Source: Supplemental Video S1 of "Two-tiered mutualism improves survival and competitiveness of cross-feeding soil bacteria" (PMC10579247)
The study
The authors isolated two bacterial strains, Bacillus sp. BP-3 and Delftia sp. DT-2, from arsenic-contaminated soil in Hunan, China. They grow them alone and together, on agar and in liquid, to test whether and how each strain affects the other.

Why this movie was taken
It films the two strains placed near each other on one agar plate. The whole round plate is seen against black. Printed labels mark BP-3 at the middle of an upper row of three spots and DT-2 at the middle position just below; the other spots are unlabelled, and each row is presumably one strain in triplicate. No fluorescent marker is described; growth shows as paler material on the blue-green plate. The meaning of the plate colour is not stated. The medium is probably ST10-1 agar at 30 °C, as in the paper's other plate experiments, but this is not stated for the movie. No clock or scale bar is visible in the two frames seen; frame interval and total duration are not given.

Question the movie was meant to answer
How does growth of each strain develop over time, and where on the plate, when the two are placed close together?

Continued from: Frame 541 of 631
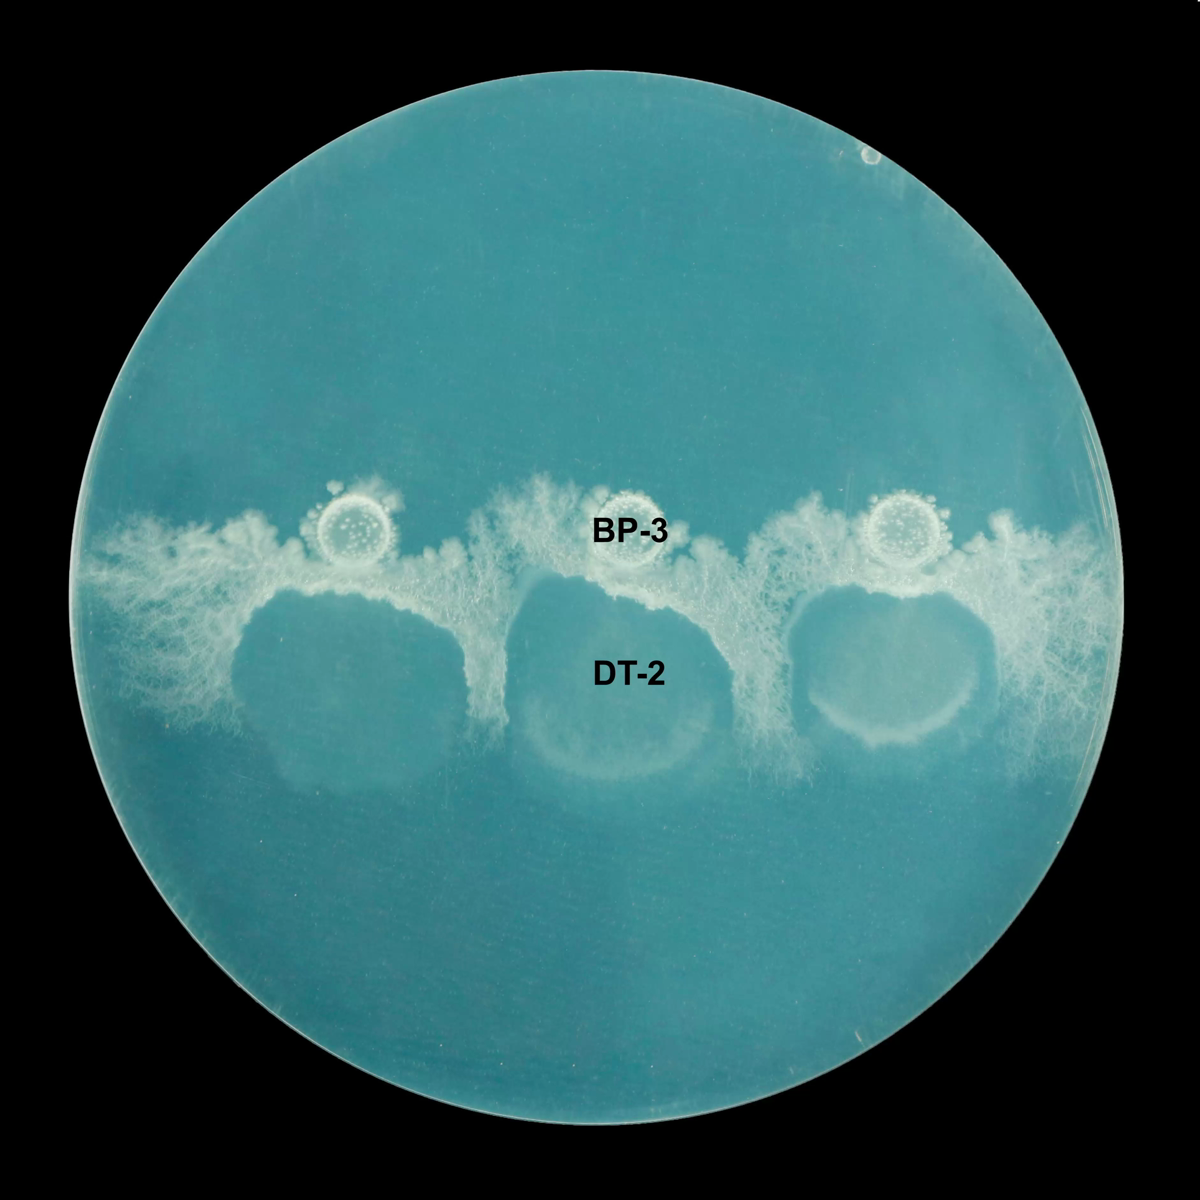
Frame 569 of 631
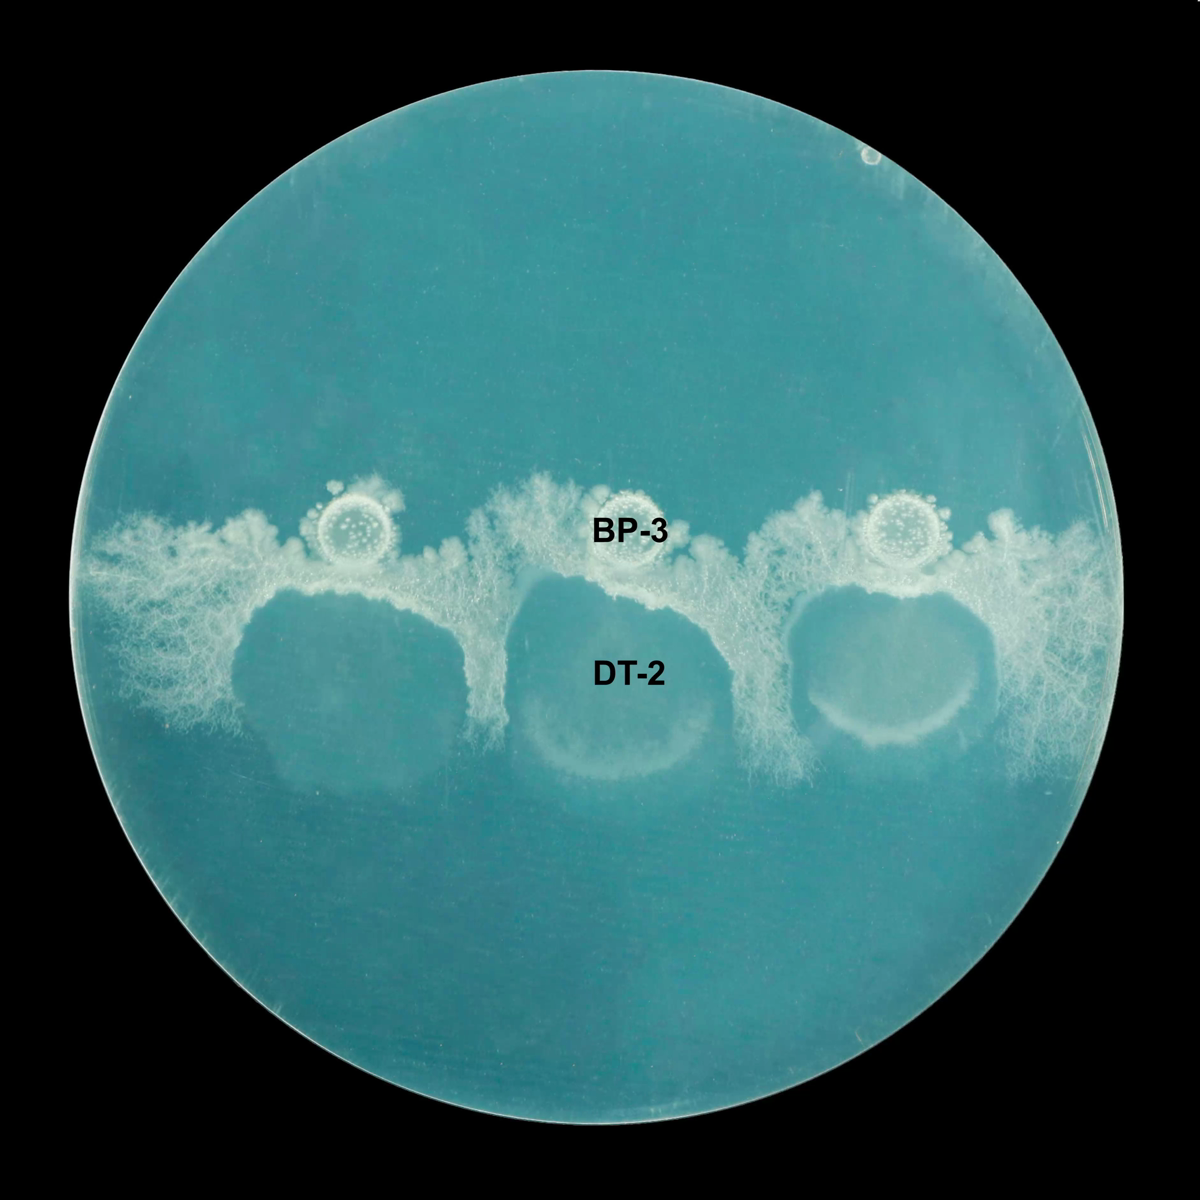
BP-3's fronts seem to hold their positions over these 28 frames, but this is not evidence that its spread has slowed. The movie is partway through one long fade between two photographs, so the fine tips beside DT-2's flanks, the left fan and the left core's far-side tuft mostly become crisper where they already stood. No rate of migration can be read inside the fade. Since it began, the left fan and the flank tips have clearly gained ground, so BP-3 was still spreading between the two photographs.

The far-side tuft stays small beside the fans next to DT-2, so BP-3's bias toward DT-2 persists.

DT-2 holds its margins. The middle and right films keep their denser far edges, the left still lacks one, and no clearing appears at the shared borders. Along the central borders the line has stayed put across several photographs while BP-3's free ends moved on, so a standoff is well supported there, but not at the flanks.

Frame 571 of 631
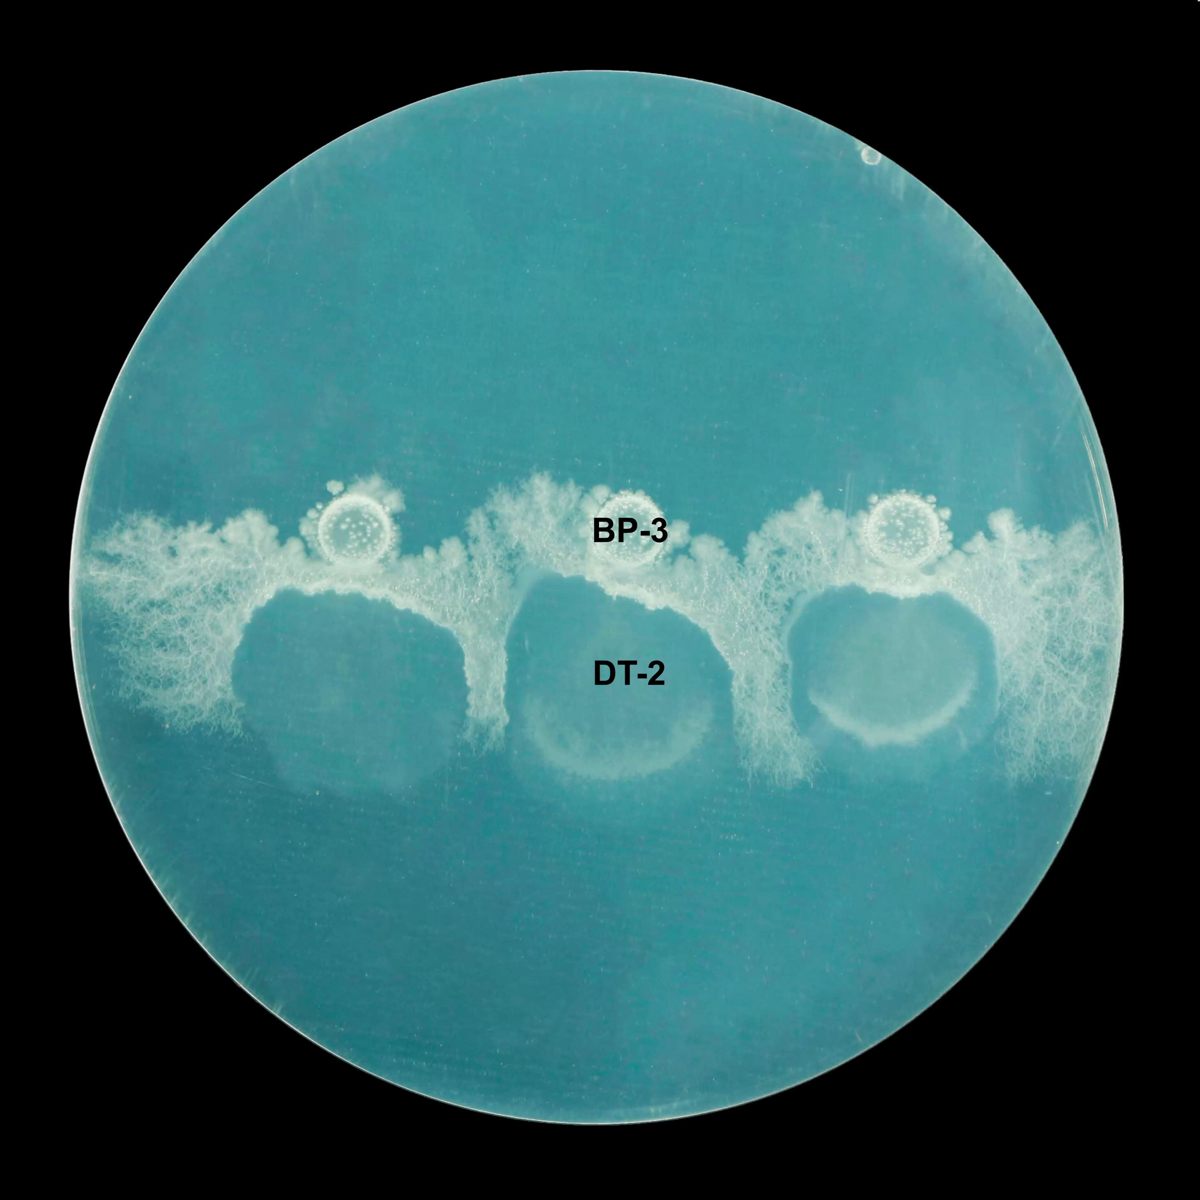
Neither strain measurably advances over these two frames. BP-3's fans, flank tips and far-side tuft hold their positions, as do DT-2's margins and denser far edges. The small tone shift in the empty agar above the cores is not growth.

The standing pattern does bear on what holds BP-3 back. Outside its cores, some of BP-3's most opaque growth lies along the border facing DT-2, most clearly beside the left and middle films. Cells have therefore accumulated there, so DT-2 has probably not strongly suppressed their growth along that line. Blocked spreading, with cells piling up behind an occupied edge, fits better than a potent inhibitor reaching into the band. However, this is also among the oldest outgrowth, so the density may have built up before any inhibition or nutrient depletion set in.

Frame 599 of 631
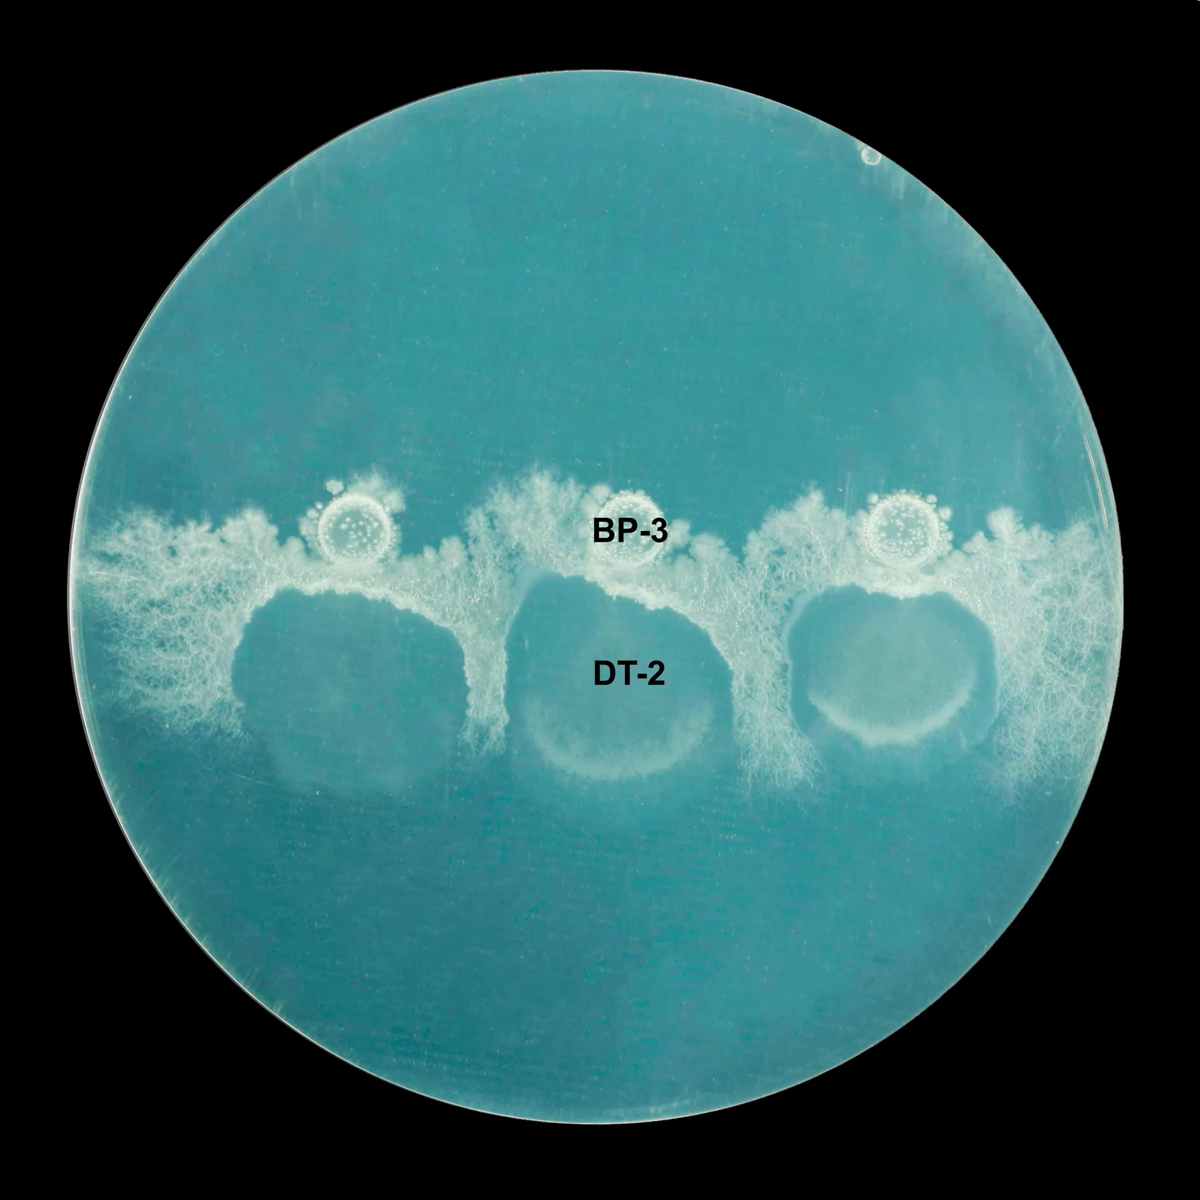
BP-3 is still advancing along DT-2's flanks. Late in the interval, faint new filaments appear well beyond the earlier tips, most clearly between the middle and right DT-2 films and outside the right one. They are faint because the next photograph is only beginning to fade in, so they show where BP-3 reaches next but not how dense it is there or how fast it moved. The left fan's lower edge shows a trace of the same, and the far-side tuft hardly changes.

The flank cells are therefore still colonising open agar. Drying agar, falling nutrients or sporulation may limit BP-3 elsewhere on the plate, but none has stopped it at these tips. The new ground again lies beside DT-2 rather than behind the cores, which keeps DT-2's local influence as the better explanation for where BP-3 spreads.

DT-2 keeps its margins and its denser far edges in the middle and right films. The central borders show neither invasion nor clearing, which further supports a standoff there.

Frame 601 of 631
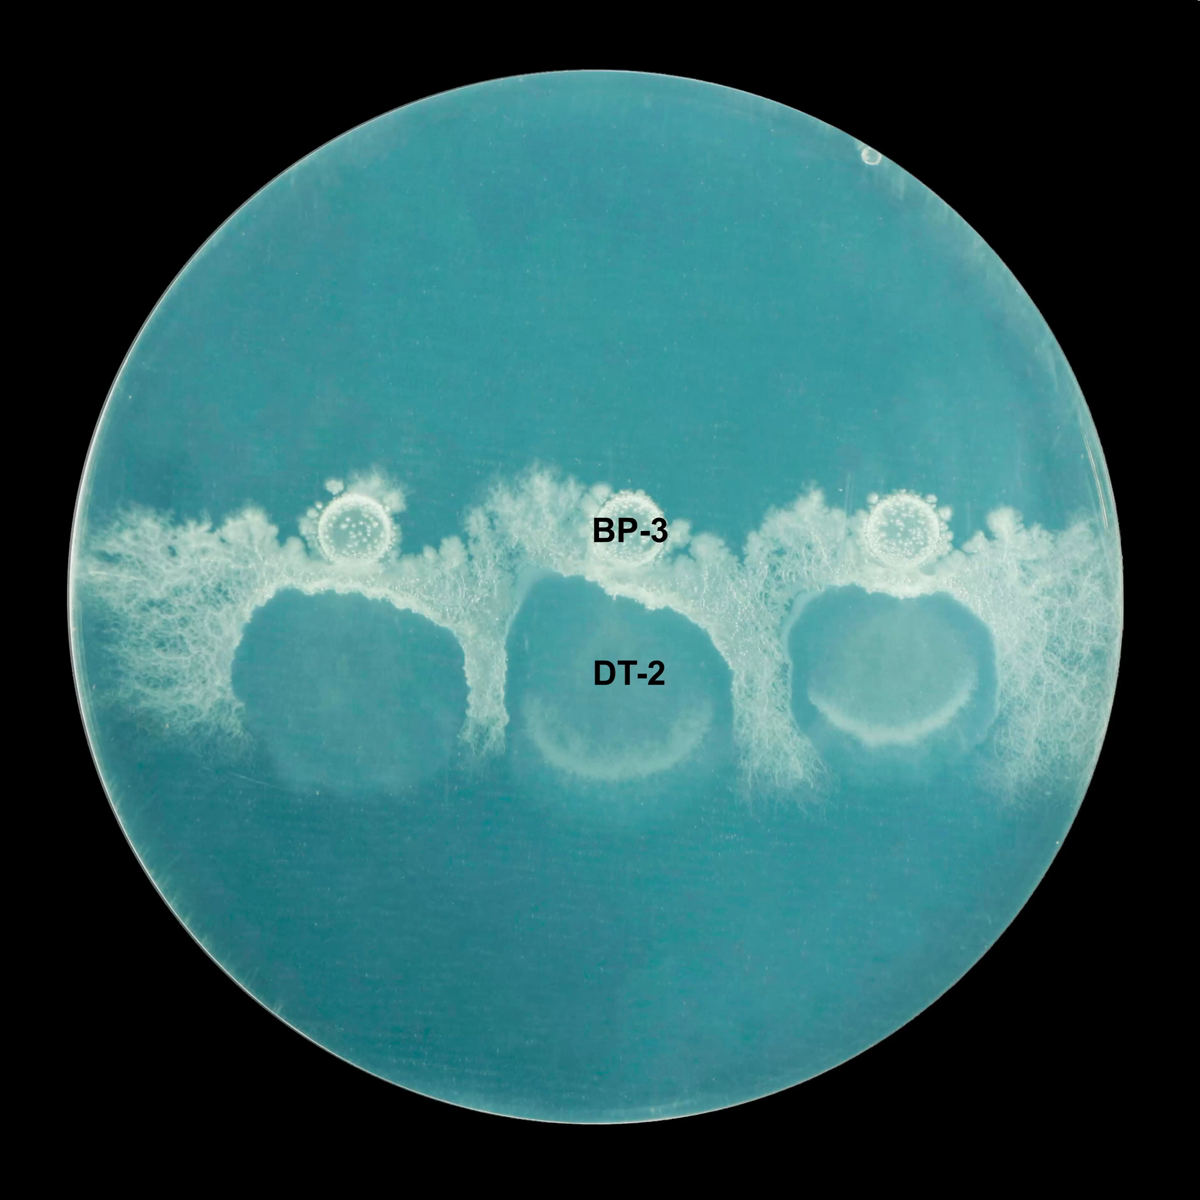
Neither strain measurably advances over these two frames. BP-3's fans hold their positions, and the new filaments at its flank tips only become a little clearer as the whole picture refreshes. DT-2's margins and the denser far edges of its middle and right films also stay put.

The standing border is less uniform than the earlier description of a compact, scalloped BP-3 margin implied. Opposite the cores it is dense and scalloped, but at the shoulders of the middle and right DT-2 films nearest the left neighbour, a smooth, translucent strip separates the branching BP-3 from the thinner DT-2 film. BP-3 reached these shoulders later, so it probably met a DT-2 edge that was already rounded and established. The strip could be a thickened DT-2 rim, a thin BP-3 layer or an overlap of both; without strain markers its owner cannot be told.

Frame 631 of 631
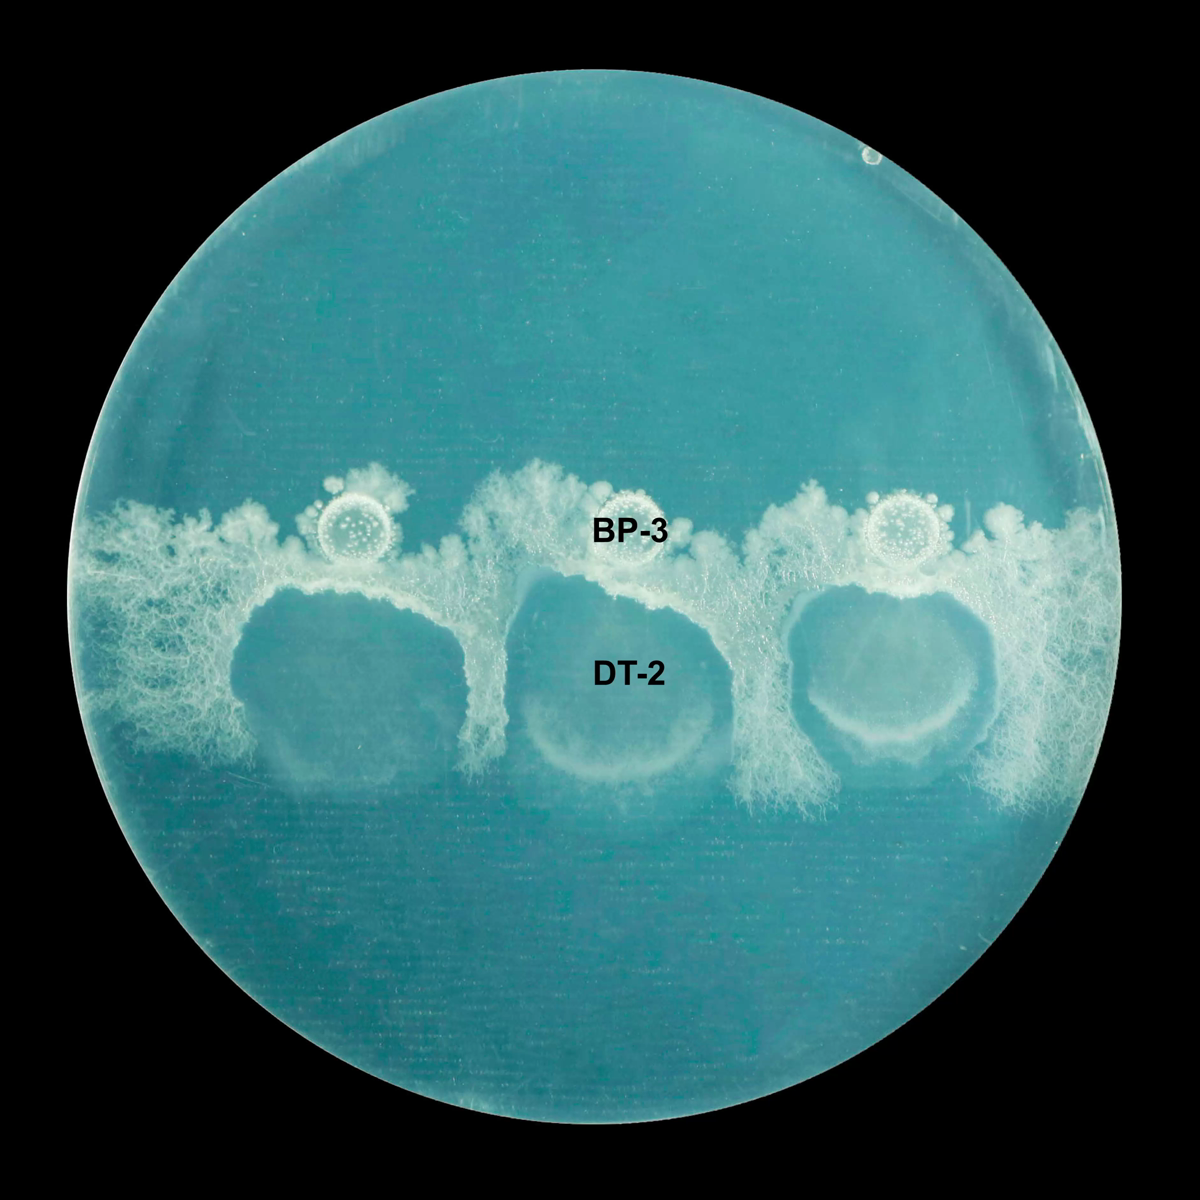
BP-3 continues to grow along DT-2's flanks, where its fine tips become dense, brush-like fronts. The clearest gains are between the middle and right DT-2 films, where the front flares toward the right film's far side, and outside that film. The left fan also fills and extends downward, so cells are probably dividing behind migrating tips. The change comes in as a steady fade to the final photograph, not as a burst, so it shows neither a restart after a pause nor an order of migration and filling.

DT-2's right film shows a fainter, lobed band beyond its dense crescent, perhaps local thickening or uneven outward growth, while its outer limit barely moves. The left film now has a few faint paler patches along its far edge, a possible weak counterpart of the crescents in the other two.

The central borders remain fixed without visible clearing. BP-3 ends by enclosing much of DT-2 while its far-side agar stays mostly bare. This best fits localized promotion of BP-3 spreading by DT-2, combined with mutual exclusion at the border; the movie cannot identify the signal.

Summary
BP-3 and DT-2 appear to interact through the agar: BP-3 spreads preferentially beside DT-2, but neither visibly enters the other's territory. At frame 1, BP-3 forms three thin films and DT-2 is not discernible. By frame 81, BP-3 has thickened in place and DT-2 has emerged as thin discs. By frame 161, BP-3 sends branching outgrowths toward DT-2, starting while bare agar still separates them, so a diffusing product or a change in the agar surface is likely. From about frame 181, direct advance nearly stops, and BP-3 spreads along the border, then outward from the band ends (frames 271–421). By frames 501–541, its fans reach the plate rim, neighbouring bands join and tips descend DT-2's flanks, where they are still advancing at frame 631. DT-2 widens early, then nearly stops; its right and middle films later develop denser far edges. The movie fades between about 20 still photographs, so faint tips, apparent lulls and sudden filling within a fade are not growth phases, and only differences between photographs count.

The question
The movie answers where and in what order growth develops clearly, but its cause only partly. BP-3 first thickens in place (frame 81), then spreads from its DT-2-facing sides (frame 161), along the shared border (frames 271–391) and around DT-2's flanks (frames 541–631). Its far-side agar stays mostly bare, and all three pairs agree. A companion movie of crossed streaks agrees too: BP-3 fans out along both sides of the DT-2 streak, while the same BP-3 streak far from DT-2 stays narrow or forms small clumps. DT-2 expands as a thin film until roughly frame 391, mainly on its free sides, without visible clearing. This best fits local promotion of BP-3 spreading by DT-2, with mutual exclusion where they meet. The promoter need not be friendly: subinhibitory antibiotics from Streptomyces make B. subtilis slide, at first toward the competitor and later deflected from it (PMC5821984). Without either strain alone on a matching plate, DT-2's effect on BP-3 is inferred, and BP-3's effect on DT-2 remains unclear.

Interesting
1. BP-3 branches that began in the DT-2-facing bands later grow back to the level of the middle core and beyond (frames 541–631), while the cores' own far sides form mostly small lobes. Cells may stay primed for spreading, or carry a heritable change. The pattern is clear; the cause is a guess. Restreak tip and core cells away from DT-2, compare their spreading and sequence them.

2. BP-3 cores become speckled with a rough rim by about frame 471, in all three colonies. This could be sporulation, matrix clumps, lysis or emerging variants. I am sure of the texture, not its cause. Sample the speckles for phase-contrast microscopy, heat-resistant spore counts and live/dead staining.

3. DT-2 builds a dense crescent away from BP-3 in its right and middle films, with only faint patches in the left by frame 631. Nutrients may last longer there, or BP-3 products may be weaker. Confidence is moderate. Compare DT-2 alone with DT-2 beside BP-3 supernatant, counting viable cells across each film.

